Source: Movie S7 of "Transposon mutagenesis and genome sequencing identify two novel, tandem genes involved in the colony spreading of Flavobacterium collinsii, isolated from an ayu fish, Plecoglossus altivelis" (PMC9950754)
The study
The authors study gliding motility and colony spreading in Flavobacterium collinsii, a bacterium isolated from a diseased ayu fish. They compare wild type with mutants in two neighbouring genes, and use the related species F. johnsoniae, with deletions of the matching genes (Fjoh_0352 and Fjoh_0353), where fluorescent strains are needed.

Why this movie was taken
It is the wild-type reference (F. johnsoniae CJ1827) for movies of the two deletion mutants. The strain is identified from the file number and movie list; it is not printed in the frames. Cells express GFP (green), which here serves to make the bacteria visible. A cover glass was laid over a colony on an agar plate and the edge of the spreading colony was filmed by confocal fluorescence microscopy with a 100× objective. Single panel; one frame every 3 s for about 10 min, with a min:s clock at top left. Scale bar 20 µm.

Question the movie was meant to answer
How do wild-type cells at the edge of a spreading colony move, individually and relative to one another, over about 10 min?

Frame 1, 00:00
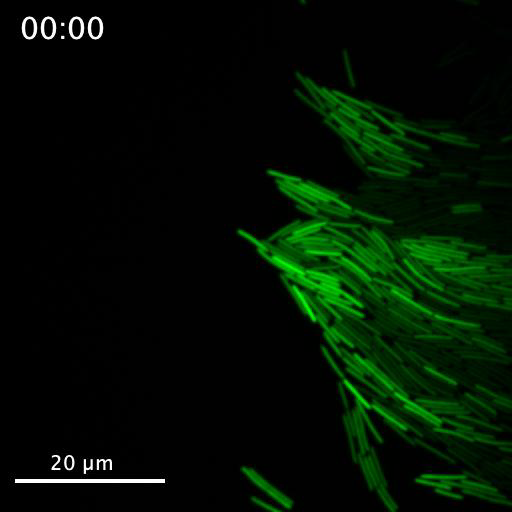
These Flavobacterium johnsoniae cells are organised as a spreading front: long, thin rods, mostly about 5-8 µm, lie side by side in rafts whose long axes mostly point toward bare ground. From other work, this species glides without flagella or pili. A rotary motor in the envelope (GldL and GldM), driven by the proton gradient, is thought to move the adhesin SprB along a helical path around the cell (PMC8986121). When SprB grips a surface, the cell body is pushed forward along its length. The type IX secretion system, which shares that motor, exports SprB. On nutrient-poor agar, cells lacking SprB do not visibly move (PMC7918930), but soft agar with glucose allows spreading without it (PMC7807042). SprB is therefore the likely drive here, not a proven one. This wild-type record sets the standard for judging the two deletion mutants.

At the start the edge is uneven. Several tapered tongues of aligned cells project from the colony, one led by a single protruding cell, and a small group lies apart ahead of the main mass. Behind the tips, rafts bend and meet at different angles, so alignment is local. Cytoplasmic GFP reports position, not motor activity, and the dimmer cells behind probably lie out of the focal plane. Such alignment fits collective gliding, but rod packing and growth could also produce it; one frame cannot show movement.

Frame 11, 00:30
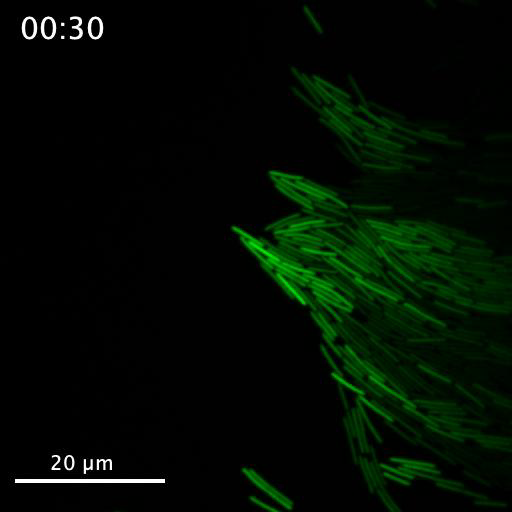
The cells are gliding at very unequal speeds, so the colony feeds cells into its tips faster than the tips advance. A raft behind the central tongue slides roughly 5 µm forward in 30 s, and another at the lower flank moves nearly 6 µm, their members keeping roughly parallel. The leading cell gains only about 1 µm, while neighbours slide up alongside it and thicken the tip. The detached group ahead barely moves.

Displacements of about a cell length in 30 s are far too fast for growth, supporting active gliding, though pushing by neighbours could contribute. Movement is not only outward: at the upper tongue, a lone cell slides back along its length into the raft, while another enters from beyond the field and heads colonyward.

These rates, about 0.2 µm/s, are well below the 1.7-2 µm/s reported for single cells on glass (PMC8986121, PMC12239597). Probably neighbours and the underlying surface resist motor-driven SprB movement, most strongly at the bare edge.

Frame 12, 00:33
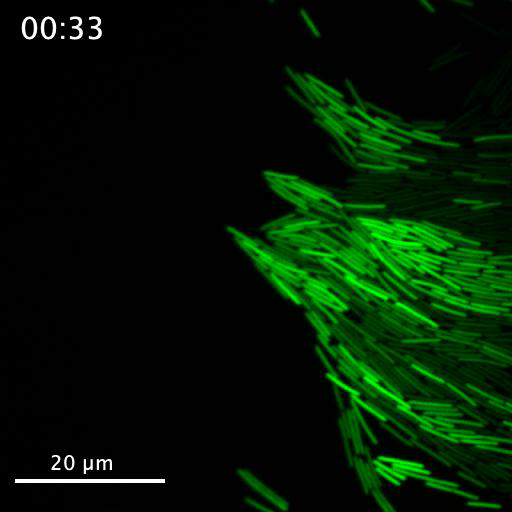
The colony edge holds its layout over these 3 s. Its near-uniform shift of about 0.7 µm is probably movement of the field, not an advance: the tongues and the detached group share it, and that group moves obliquely to its own axis, whereas gliding carries rods lengthwise. The brightening is equally unlikely to be new GFP, which cannot accumulate this fast. A refocus or illumination change fits, and close-packed rods now resolved behind the tips support the earlier guess that these dim cells lay out of focus.

Discounting the shift, cells still glide individually. One rod in the central mass slides forward roughly 1 µm, opening a gap from the slower cell behind it, and the small lower raft advances about 0.5 µm. The lone cell above the upper tongue keeps moving colonyward by a similar distance. Aligned neighbours therefore move at different speeds, probably because adhesin grip and local resistance differ, although pushing remains possible.

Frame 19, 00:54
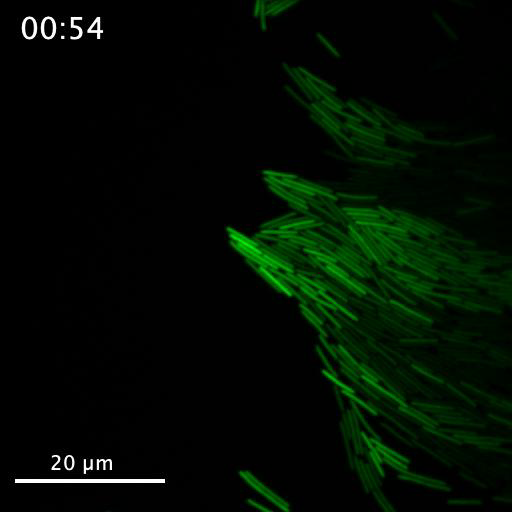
The colony is still packing cells into a nearly stalled edge: feeder cells glide while the leading cell at the central tip creeps by only about half a micrometre in 21 s. Followers slide up almost level with it, turning a one-cell point into a small bundle. The raft behind gains 2-3 µm, whereas the small lower raft moves 3-4 µm and joins the flank strand, with cells following behind it. With the tip and detached group so slow, these displacements are real gliding. The bare surface probably resists SprB-driven movement more than ground beside other cells does, perhaps because it is drier or lacks matrix: in other work, leading cells lay a path of extracellular filaments and later cells follow such paths (PMC8269157, PMC7918930).

Traffic remains two-way. The lone cell beyond the upper tongue travels almost 4 µm colonyward along its axis, with no neighbour touching it, so it must propel itself. One rod on the central tongue's flank slips back about 2 µm, and a new group enters beyond the upper tongue.

The inner colony dims while the detached group does not, suggesting a focus change rather than GFP loss.

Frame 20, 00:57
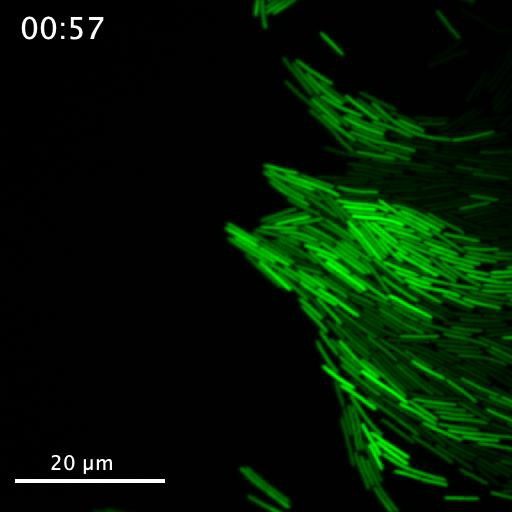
The cells keep the same traffic pattern over these 3 s, with individuals gliding while the colony edge stays put. The tips and detached group shift together by about 0.4-0.7 µm, again a field movement rather than an advance. Relative to that shift, the central leading cell makes no clear progress, whereas the lone cell beyond the upper tongue glides about 0.6 µm further colonyward along its axis. At roughly 0.2 µm/s, it keeps its earlier direction and pace, consistent with sustained SprB-driven propulsion. Below the lower flank, a lone rod slides about 0.5 µm toward the bare side.

The inner colony brightens sharply while the central tip and detached group soften, supporting a focus change rather than GFP synthesis. Closely packed, mostly parallel rods now resolve far behind the front, so a large reserve of cells stands behind the tips. Strongly and weakly fluorescent rods remain intermingled, probably because they differ in height or GFP content; this says nothing about their motor activity.

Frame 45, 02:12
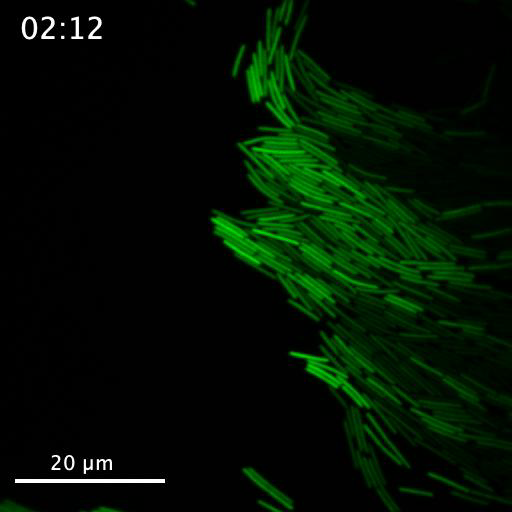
The colony edge is now advancing by recruitment: rafts glide into slow tips, which broaden into blunt fronts. The raft behind the middle tongue travels about 13-14 µm in 75 s, largely keeping its alignment, and reaches a tip that itself gained only 4-5 µm, where its cells fan across it. At nearly 0.2 µm/s, the raft keeps the earlier feeder pace. The central tip gains 2-3 µm relative to the nearly motionless detached group.

The group entering beyond the upper tongue slides along the edge, and its foremost cells reach the middle tongue by 02:12, closing the gap. The colony is thus fed from the side as well as from behind. The lone colonyward cell meets the upper raft, turns parallel to its rods and glides on inward along its outer margin. It covers some 15 µm at nearly 0.3 µm/s before it dims behind the raft, so contact redirects this cell without recruiting it outward. At the lower flank, a leader moves outward about 5 µm, nearly pausing partway, and followers gather beside it.

Probably cells ease one another's passage, by sharing moisture or matrix or by pushing, while SprB supplies propulsion; these frames cannot separate those contributions.

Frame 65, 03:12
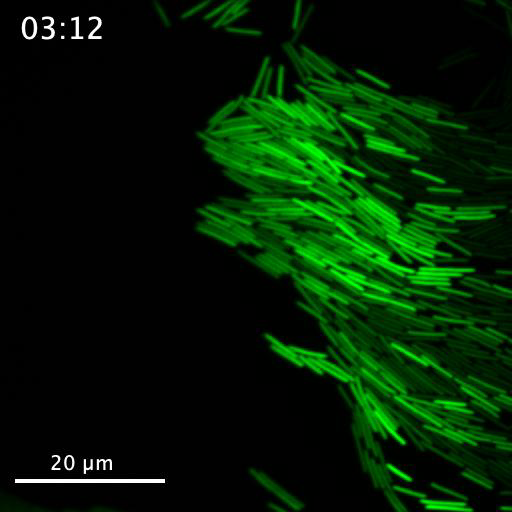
The middle tongue is now the fastest part of the colony edge: it advances about 6 µm in 60 s relative to the detached group, draws level with the central tip, which gains about 3 µm, and broadens into a rounded head. The lower-flank strand also extends about 5 µm, but by a change of leader: the front rod stops after about 1 µm, and by 02:54 followers have slid past it and carry the tip on. A stalled leader therefore does not hold back the cells beside it.

Cells arriving from the side turn on contact. One lone rod glides up to the middle tongue, swings round and settles along its leading margin. Most of that group meets the tongue's flank, rotates parallel to its rods, and some then stream colonyward between it and the upper raft, opposite to the outward traffic, so only part of this group feeds the edge.

Contact probably steers rigid rods mechanically while SprB-driven propulsion continues, so cells share an axis without sharing a direction. Adhesion between cells could help, but these frames cannot show it. A gap opens behind the central tip's leading bundle as it slides ahead of its followers, so local cohesion is loose.

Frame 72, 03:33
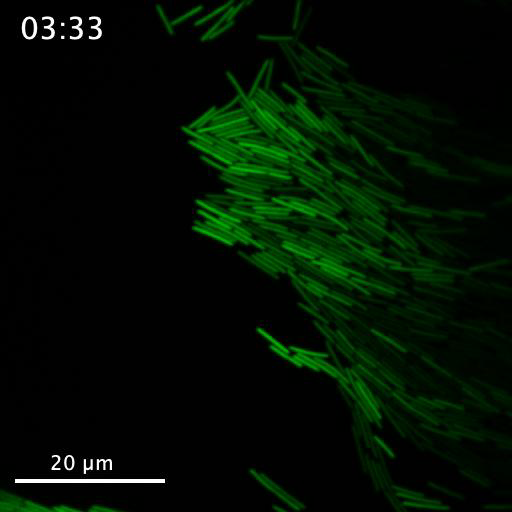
The colony keeps pushing outward through its middle tongue while a return stream quickens beside it. That tongue gains about 2 µm in 21 s relative to the unmoving detached group, matching its earlier pace, whereas the central tip gains less than 0.5 µm. Feeders again outrun leaders: on the lower flank a small bundle and a lone rod behind it each glide about 4 µm outward, but the leader advances only 1-1.5 µm.

Between the middle tongue and upper raft, a small raft travels about 6.5 µm colonyward, and thin rods along the tongue's flank about 8 µm. At 0.3-0.4 µm/s, this is among the fastest traffic so far, probably because loosely packed cells meet less resistance. On the far side of the upper raft, a lone rod glides about 6 µm the other way, outward along the margin, at a similar speed. Another lone rod covers some 4 µm to reach that raft, untouched by neighbours for most of the way, so it must propel itself. A further rod pokes out of the middle tongue's margin at an angle, so alignment does not trap cells.

The inner colony dims as tip cells sharpen, probably a focus change rather than GFP loss.

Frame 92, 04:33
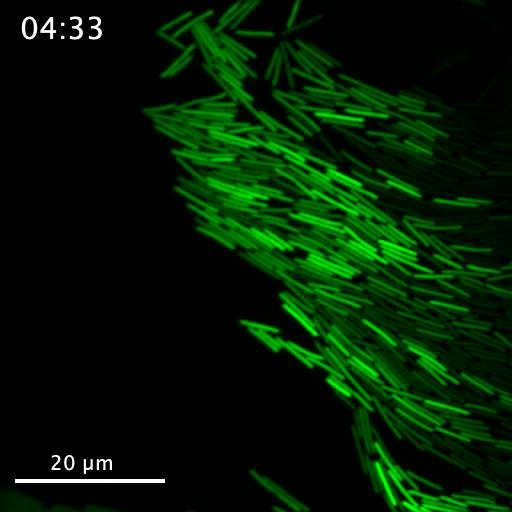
The colony edge is smoothing into a broad front while opposite streams run side by side. Relative to the unmoving detached group, the middle tongue keeps its pace, about 6 µm in 60 s, and cells fill the notch between it and the central tip. That tip gains about 3 µm on its upper side but almost nothing on its lower side.

On the middle tongue's upper flank, where a rod had poked out, aligned cells now glide outward as a new tongue, about 11-12 µm at 0.2 µm/s, until they meet cells entering from beyond the field. Beside them, the small return raft slides about 15 µm colonyward, still in order, and leaves a gap next to the upper raft. Steady motion both ways through adjacent lanes argues against one pushing or flow force moving all cells, and fits SprB-driven gliding, with each cell's direction probably set by its own adhesin track.

On the lower flank, a bundle again outruns the leader, which gains only about 2 µm.

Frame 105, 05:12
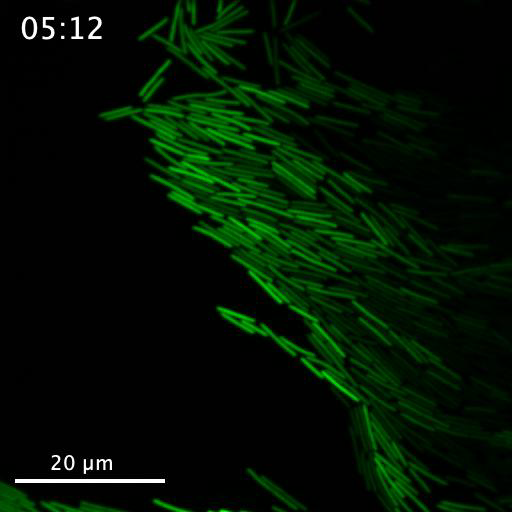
The colony edge is still being fed lengthwise, and the lower flank now works as a track along which cells follow one another. A brightly fluorescent rod (or tight pair) leaves the lowest cluster, rounds the bend in the colony margin and joins the flank strand, covering about 14 µm in 39 s. At 0.35 µm/s it far outruns the leader, which gains about 3 µm. It curves while rounding the bend, so these rods flex, and contact with neighbours probably steers it while SprB propels it. Nearby, a bundle slides about 5 µm along the colony margin and docks against the central mass, while cells behind the leader draw out into a thin file.

On the middle tongue, a leading pair advances over 5 µm at roughly 0.14 µm/s and almost separates from cells gaining 3-4 µm, so recruitment does not hold leaders back. Rods, apparently from the upper raft, refill the gap beside it. The detached group barely moves. Inner-colony dimming, while another group brightens near the lower border, probably reflects focus.

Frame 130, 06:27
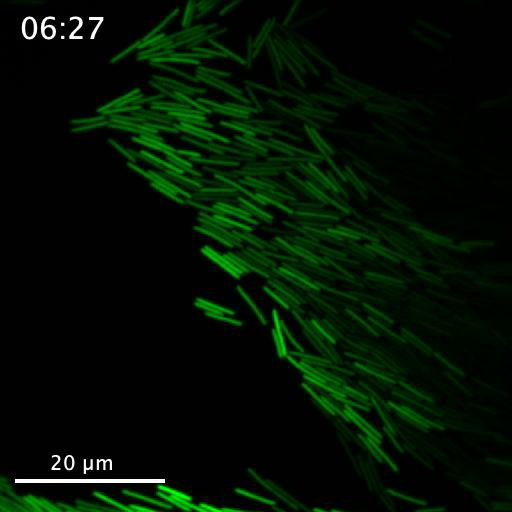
The colony keeps broadening while its lower-flank file breaks up: leaders do not stay tied to followers. The leading bundle gains only about 3 µm in 75 s, yet separates because the thin rod behind it lags and the bright bundle behind that swings steeply toward the colony margin. Contact probably levers these rods round as they glide; any adhesion between cells must be weak or transient.

Beside the gap, a raft assembles. Two rods slide about 6 µm in 24 s (0.25 µm/s), draw alongside slower rods, and the group then moves outward together at 0.1 µm/s. Slowing on joining suggests shared resistance at the bare edge, with SprB still probably driving. The lowest cluster streams up into the bend, straightening the margin.

Above, a lone bundle docks at the middle tongue's tip, which gains about 4 µm, while the formerly fanned upper group turns outward. Near the lower border, more rods have moved into view, so arriving cells, not just focus, probably explain the earlier brightening there.

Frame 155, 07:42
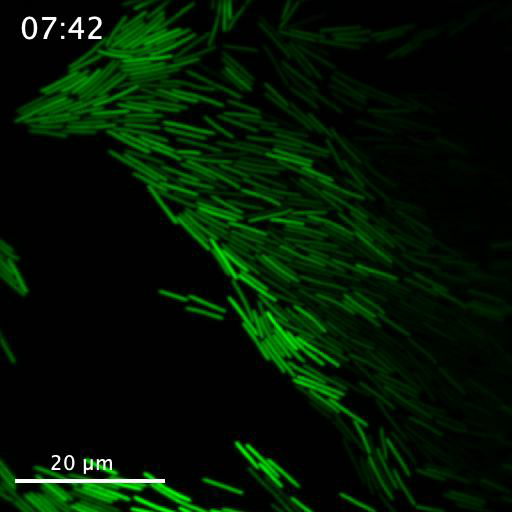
The colony's formerly fanned upper group and the middle tongue merge into one pointed front. The group, enlarged by cells arriving from beyond the field, has lined up as a raft and slides outward, slowly at first and then at roughly 0.3 µm/s, covering about 15 µm in all; its rods lie along the tongue's flank by 07:18. The combined tip gains about 7 µm, fastest at the end, so joining need not slow cells. Probably converging rafts share wetter or matrix-coated ground or push together, with SprB gliding as the drive. The older upper raft stays behind this front.

On the lower flank, rods stream along the margin. The steep bright bundle comes apart: one part glides about 12 µm (0.17 µm/s), turning parallel to the margin, while a rod beside it stays nearly still. The raft behind passes that rod and closes the gap. Such independence fits self-propulsion steered by contact. The separated leaders also stagger into a file, so even small bundles are not rigidly bound.

More cells enter the bare ground from beyond the field, and the lower group extends into it, narrowing the uncolonised area.

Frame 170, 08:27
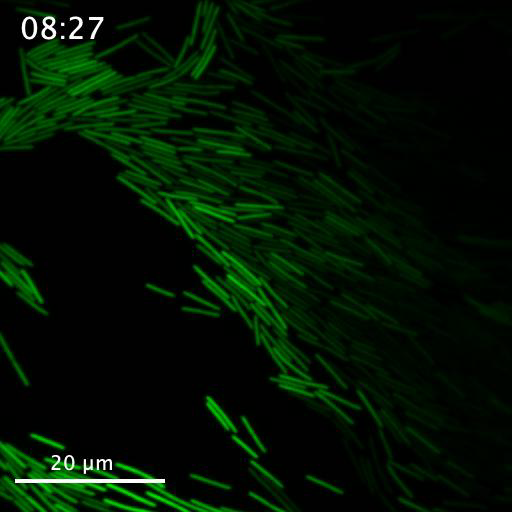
The colony is now sending an unbroken stream outward along its upper front: the newly joined raft glides about 10-11 µm in 45 s (over 0.2 µm/s), most of its rods still parallel. The combined tip leaves the field, so its progress can no longer be measured. Behind the raft a gap opens, and a steep raft from beyond the field slides in. It covers about 5 µm by 08:06, then slows sharply near the stream, where some rods curve into line, again suggesting contact steering of self-propelled cells.

On the lower flank, bright rods follow the margin for about 8 µm (0.18 µm/s), while the separated leaders gain only about 0.3-2 µm. The raft behind them splits, its inner part outpacing its outer part; another bundle angles out at the bend and nearly stalls.

In the bare ground a pair advances about 7 µm, pulling ahead of its companions. Such gliding without a surrounding raft means resistance there cannot be uniformly high. Drier or uncoated ground is therefore an incomplete explanation for slow leaders; individual adhesin grip or local conditions probably matter too.

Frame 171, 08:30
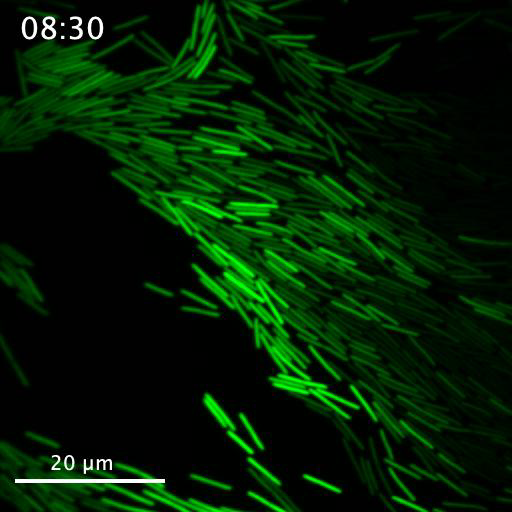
The colony keeps its layout over these 3 s while individual rods go on gliding outward at unequal speeds. Along the lower flank, a rod just inside the margin slides lengthwise by more than 1 µm (about 0.4 µm/s), whereas the separated leaders shift only 0.3 µm or less, close to the limit of what can be measured. Farther in, one rod slips about half a micrometre past its parallel neighbour, so close packing does not lock cells together. That fits separately driven SprB motors, although pushing could add to it.

The inner colony brightens while the group that entered the bare ground dims without moving away. This opposite change indicates refocusing, probably across a tilted or uneven surface, rather than GFP synthesis or loss. Far behind the edge, aligned rods with small gaps between them are resolved again, so the outward stream still has a large reserve after more than 8 min.

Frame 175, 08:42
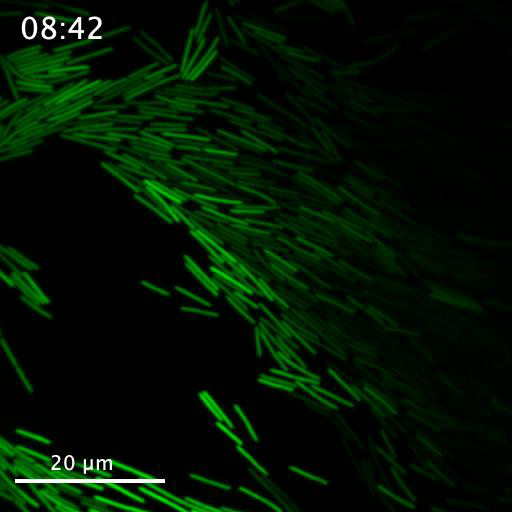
The colony is sending fast followers past slower neighbours along its lower flank. A bright pair just inside the margin glides about 5 µm outward in 12 s (over 0.4 µm/s), leaving a small gap behind it. Nearby, one rod slides steadily past its parallel neighbour by more than 4 µm while that neighbour makes little net progress. Such long shear between touching rods strengthens the case for separately driven SprB motors and shows that any cell-cell adhesion there must yield readily, though pushing could still contribute.

Leaders again lag. In the bare ground the pair that had pulled ahead gains about 0.9 µm, while its companions gain 1.2-2 µm and close up behind it. This leader's speed therefore varies with time, probably with adhesin grip or local moisture.

Where the steep raft meets the upper stream, its rods splay at the foot, probably because passing cells drag or push them.

The inner colony dims as the group in the bare ground sharpens, reversing the last focus change.

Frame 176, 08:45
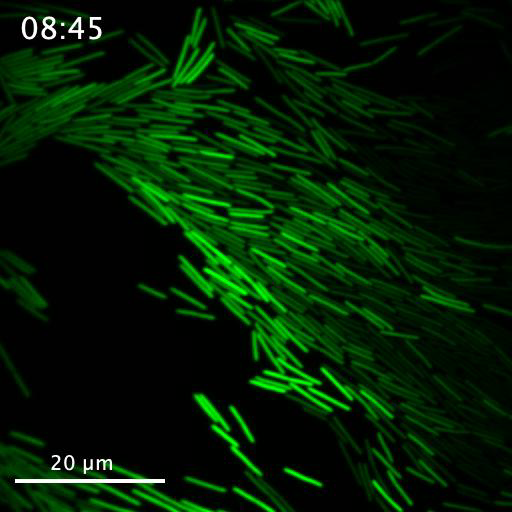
The colony keeps sending cells toward a nearly stationary edge, and followers still do most of the moving. The whole field shifts by about 0.6 µm, which the separated leaders, the pair in the bare ground and a lone rod there all share, so none of them clearly advances. Relative to that shift, the bright pair inside the lower flank glides about 1.4 µm in 3 s, holding its pace of over 0.4 µm/s. Farther in, one rod slides about 1.2 µm along its own axis while two parallel rods just behind it barely move. Sustained single-cell speed beside still neighbours fits separately powered SprB tracks, with differing grip probably setting who moves.

As focus returns to the inner colony and softens the groups ahead, a pair far behind the edge also appears to glide outward by nearly 1 µm. The reserve is therefore probably motile itself, not merely awaiting space at the front. At the upper stream, the steep raft's foot slips outward by a similar distance, consistent with drag from passing cells or its own gliding.

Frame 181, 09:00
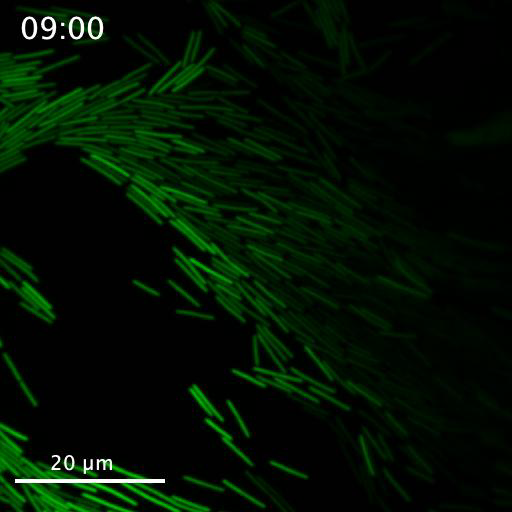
The colony still feeds its edge through cells gliding singly at very different speeds, and they leave partners and bundles as they go. One rod low on the flank travels about 6 µm in 15 s (0.4 µm/s), turning steeper through loosely packed ground; its steady pace fits sustained SprB-driven propulsion. At the bend, another slides nearly 3 µm out of its bundle while a neighbour gains about 1 µm and a short steep rod hardly moves. Two separated leaders creep about 1 µm, and the third stays still, so the field has not shifted.

The steep raft at the upper stream resumes sliding. Its splay closes as rods line up and slip roughly 3 µm into the flow, so its near-halt was temporary; contact probably turns them, with drag or their own gliding moving them. Far behind that stream, a defocused raft enters from the colony's interior and slides outward about 5 µm, probably at a different height from the cells it meets.

Across the bare ground, a lone rod glides about 1 µm the opposite way, so gliding direction here is not dictated by the main outward stream. Inner dimming as this side sharpens indicates refocusing.

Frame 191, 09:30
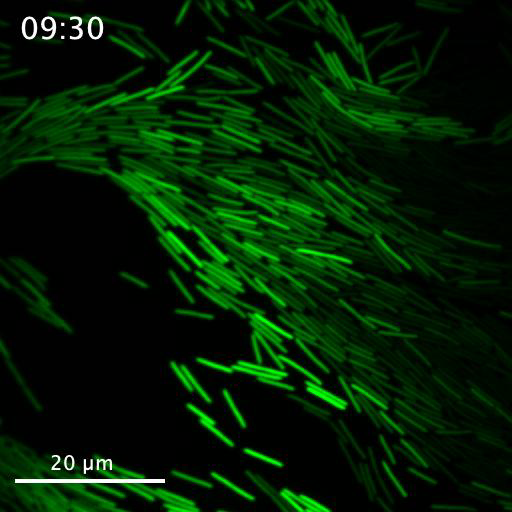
The colony's fastest movement so far is a curved raft that glides out of its interior behind the upper stream. Its leading edge advances about 20 µm in 30 s (nearly 0.7 µm/s), bending round the cells already there, and can be followed through most of the focus changes, which affect its sharpness more than its position. It overlies dimmer rods, so it probably glides at another height, over or under them. Cells from deep in the colony can therefore outrun every edge cell, approaching half the speed reported for single cells on glass (PMC8986121).

Elsewhere cells glide alone past slower neighbours. Deep in the packed mass, one bright rod slides about 6 µm in the last 15 s (0.4 µm/s), so close packing does not itself stop a cell. On the flank, another covers about 8 µm in 30 s, turning shallower until it lies across the head of the steep fan, whose rods barely move. Self-propulsion by SprB, steered by contact, fits both better than a shared push.

At the bend, staggered rods draw into a parallel raft, while one cell leaves about 5 µm ahead. The steep upper raft now feeds into the stream, its rods lining up.

Across the bare ground, the arriving group glides about 2 µm toward the colony, opposing the outward stream and narrowing the gap.

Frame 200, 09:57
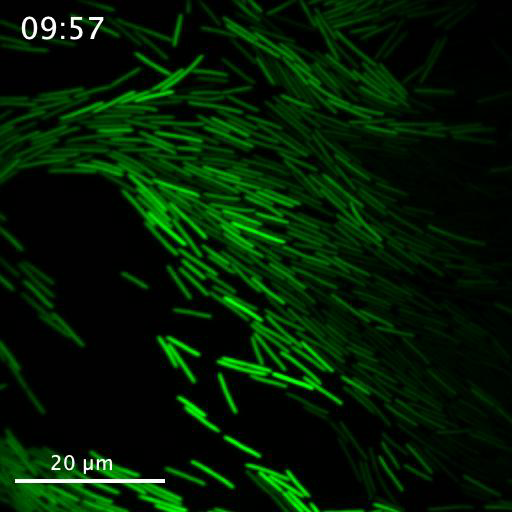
The colony is still moving cells past one another at its edge, with opposed streams crossing behind the upper front. The fast raft from the interior glides on outward, about 14 µm in 27 s (0.5 µm/s), while beside it a steeper raft slides roughly 6-7 µm colonyward. Each keeps its own heading, so no single push or flow moves both; separately driven gliding fits best. Refocusing alters their sharpness but cannot make neighbours travel in opposite directions.

The bright rod deep in the mass travels about 9 µm (0.35 µm/s), almost steadily, so its earlier speed was no brief shove. Another bright rod leaves the nearly still steep fan and slides about 4.5 µm to the flank bundle ahead.

Lower down, partners separate and regroup. A tight pair staggers into a file, and its front rod gains nearly 5 µm and docks against a raft that gains 2 µm. A rod ahead of that raft swings steeper and joins the foremost pair, which itself advances about 3.5 µm, so leaders here are no longer slow. Contact probably guides this regrouping. A lone rod nearby stays put, excluding field shift.

The opposing group gains another 2.4 µm across the bare ground.

